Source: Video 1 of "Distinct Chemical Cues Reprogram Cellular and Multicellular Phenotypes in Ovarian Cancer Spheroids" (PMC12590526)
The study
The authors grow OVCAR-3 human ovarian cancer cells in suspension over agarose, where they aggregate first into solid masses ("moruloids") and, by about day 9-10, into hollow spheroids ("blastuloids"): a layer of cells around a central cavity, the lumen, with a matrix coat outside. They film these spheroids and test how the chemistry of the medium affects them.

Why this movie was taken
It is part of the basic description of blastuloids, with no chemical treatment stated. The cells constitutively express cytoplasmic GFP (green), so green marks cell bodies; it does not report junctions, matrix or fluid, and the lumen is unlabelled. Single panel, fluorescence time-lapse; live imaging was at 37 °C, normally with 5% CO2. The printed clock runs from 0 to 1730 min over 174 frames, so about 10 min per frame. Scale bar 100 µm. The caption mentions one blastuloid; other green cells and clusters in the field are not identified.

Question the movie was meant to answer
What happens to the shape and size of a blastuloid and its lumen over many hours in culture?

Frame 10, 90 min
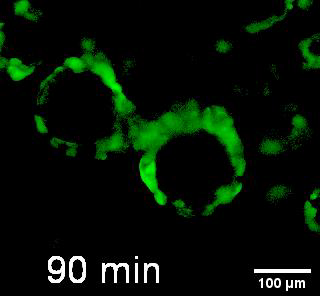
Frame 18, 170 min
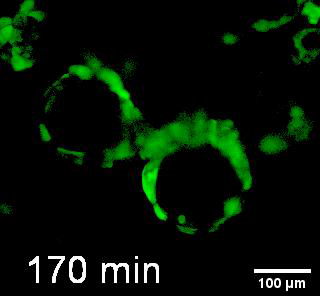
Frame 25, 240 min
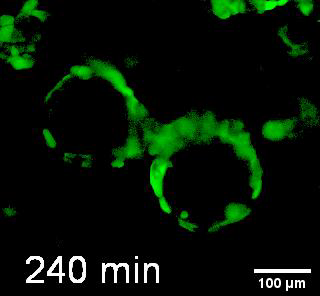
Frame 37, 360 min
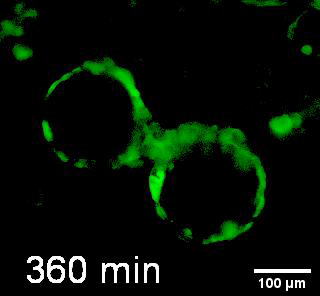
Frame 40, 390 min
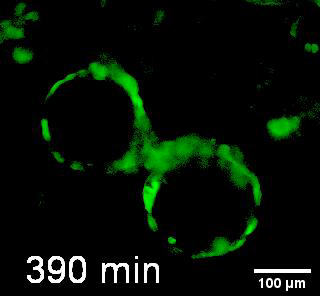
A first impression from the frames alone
The lumen is a repeated slow-fill, fast-empty oscillator without a fixed period. The lumen widens over hours and shrinks within one or a few 10-min frames, at about 80-90, 710-740, 780-800, 970-980 and 1540-1550 min. It reopens each time except during the stepwise losses of 780-840 min. Wall cells slim during filling and thicken at the losses, while unrelated clusters hardly change at the sharpest drops, so these are not simply focus jumps. Pump-driven filling with intermittent loss of the seal is inferred. A cancer spheroid without fluid homeostasis at a set size is the main unexpected behaviour here, although similar cycles are reported in other lumen-forming organoids.

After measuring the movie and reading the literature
Cancer cell bubbles slowly inflate, then suddenly deflate
In two joined hollow balls of ovarian cancer cells, each cavity fills over hours and then loses volume within about 10 to 60 minutes, nine times in all and at irregular times; the source paper already reports this cycle.

What is untested comes first: the movie has one optical section and cytoplasmic GFP, so it cannot show fluid, pumps, seals or contraction. Two tests I ran also limit the claims. Wall area in section matches conservation of wall volume in only 3 of 8 comparisons, and a timing test of the two lumens was inconclusive.

What is seen is clear. Two joined hollow spheroids are in view. I traced both lumens through 174 frames and found 9 loss episodes, 5 in the lower-right lumen and 4 in the upper-left. All five losses named by the first reader are there. In the first full fill the lower-right radius grows about 3 µm per hour; the losses run at 26-186 µm per hour. Three lower-right losses took about half the volume, if spherical. Outer radius fell in 8 of 8 comparisons and the wall thickened beyond one-frame noise in 5 of 6. Reopening is less complete than stated: full return followed 5 of 9 episodes, and the three late ones had little film left.

Focus jumps do not explain the pattern as a whole. At 80-90 min the background held still and the neighbour lumen grew. They may contribute at 970-980, 1540-1550 and 1620-1630 min, where wall area or background also misbehaves. Falls recur in 3 of 3 lumens of Video 2, cleanly cyclic in one, and by eye in Video 6. The one acid-treated spheroid shows none in 15 h.

Slow fluid entry with intermittent escape is the best account. The paper's fluorescein loss supports escape. A failing seal as trigger is an inference: 2 mM EDTA and acid fit it, while mild calcium changes had no discernible effect on the cycles. Contraction remains open. Nine events show no obvious period but cannot exclude a noisy one.

The core finding is in the source paper: section 2.1, this very pair in Fig. 1G, a trace in Fig. 1H and 15 blastuloids in SI Fig. 1. SI Fig. 3 adds six under mild EDTA. The same cells were shown fluctuating earlier (PMC8358442), and pancreas and cholangiocarcinoma organoids were shown inflating and suddenly collapsing, with an osmotic-rupture model (PMC7903752). That weakens the claim that the behaviour is unexpected.

What remains is small: in 3 of 7 measurable episodes one lumen shrank while its joined neighbour grew. In 3 others the partner shrank too, two of these being one shared event. That is a lead about local release in one pair, not a result.

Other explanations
1. Change of focal section rather than volume (about 7% for the whole pattern; about 30% as a contributor at 1540-1550, 970-980 and UL 1620). For: wall area departs from conservation in 5 of 8 comparisons, strongly at 970 and UL 1620; background also changed at 1540. Against: steady background and growing partner at 80-90 min, hours-long recovery, repetition in brightfield Video 6, paper's dye loss.
2. Active contraction expels fluid (about 30% as the main trigger). For: outer radius falls and cells thicken. Against: passive recoil looks the same in cytoplasmic GFP. Untested; no myosin inhibition was found in the passages read (a search on those words returned none).
3. Fluid moves between the joined lumens (about 5%). For: shared wall; LR and UL grew as the other fell at UL 660-700, LR 80 and LR 970. Against: those gains are small (ratio 1.03-1.07), and at 500-520 and 1540-1550 the partner also shrank.
4. Change in the medium, such as CO2/pH (about 5%). For: basic pH collapses lumens (Video 5, Fig. 5B); both lumens shrank at 1540-1550. Against: other large losses are not shared by both.

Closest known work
PMC12590526 (source, opened): same movie and cycle, same fluid-flux account; calls it periodic and samples at 1 h in Fig. 1H.
PMC8358442 (opened in passages): 'temporal fluctuations in lumen size' in OVCAR3, G1M2 and patient ascites blastuloids (its Videos 3-5). Same system; no 10-min loss measurement in the passages seen.
PMC7903752 (opened in passages): pancreas and cholangiocarcinoma organoids that inflate, suddenly collapse and expand again, modelled as osmotic influx plus rupture. Same sawtooth and proposed cause; different tissue.
PMC11269295 (opened in passages): pancreatic cancer organoids with fluid-driven fractures and transient microlumens; not this cycle.
PMC8664257 (abstract opening only): osmotic inflation-deflation in Hydra spheroids.
Left as new: only the 10-min timing of two lumens sharing a wall, in one pair.

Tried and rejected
Independent or coupled lumens: circular-shift test inconclusive. Wall-volume conservation: fits 3 of 8 comparisons, so my earlier statement that wall area is roughly conserved is withdrawn. 'Reopens each time': full return after 5 of 9 episodes only. Fixed size trigger: start radii too variable. Fixed period: too few events to test. Constant fill speed: about 3 µm/h in most well-filled phases but 1.3-5.5 in others and 11-18 in early refilling, so rejected. Duplicate frames: none. Threshold dependence: drops persist. Unreliable fits: R below about 18 px (UL 690-900, LR 980-1060 min). Small LR steps at 450-510 min may be clock text. Searches for joined lumens and sawtooth collapse found nothing closer.

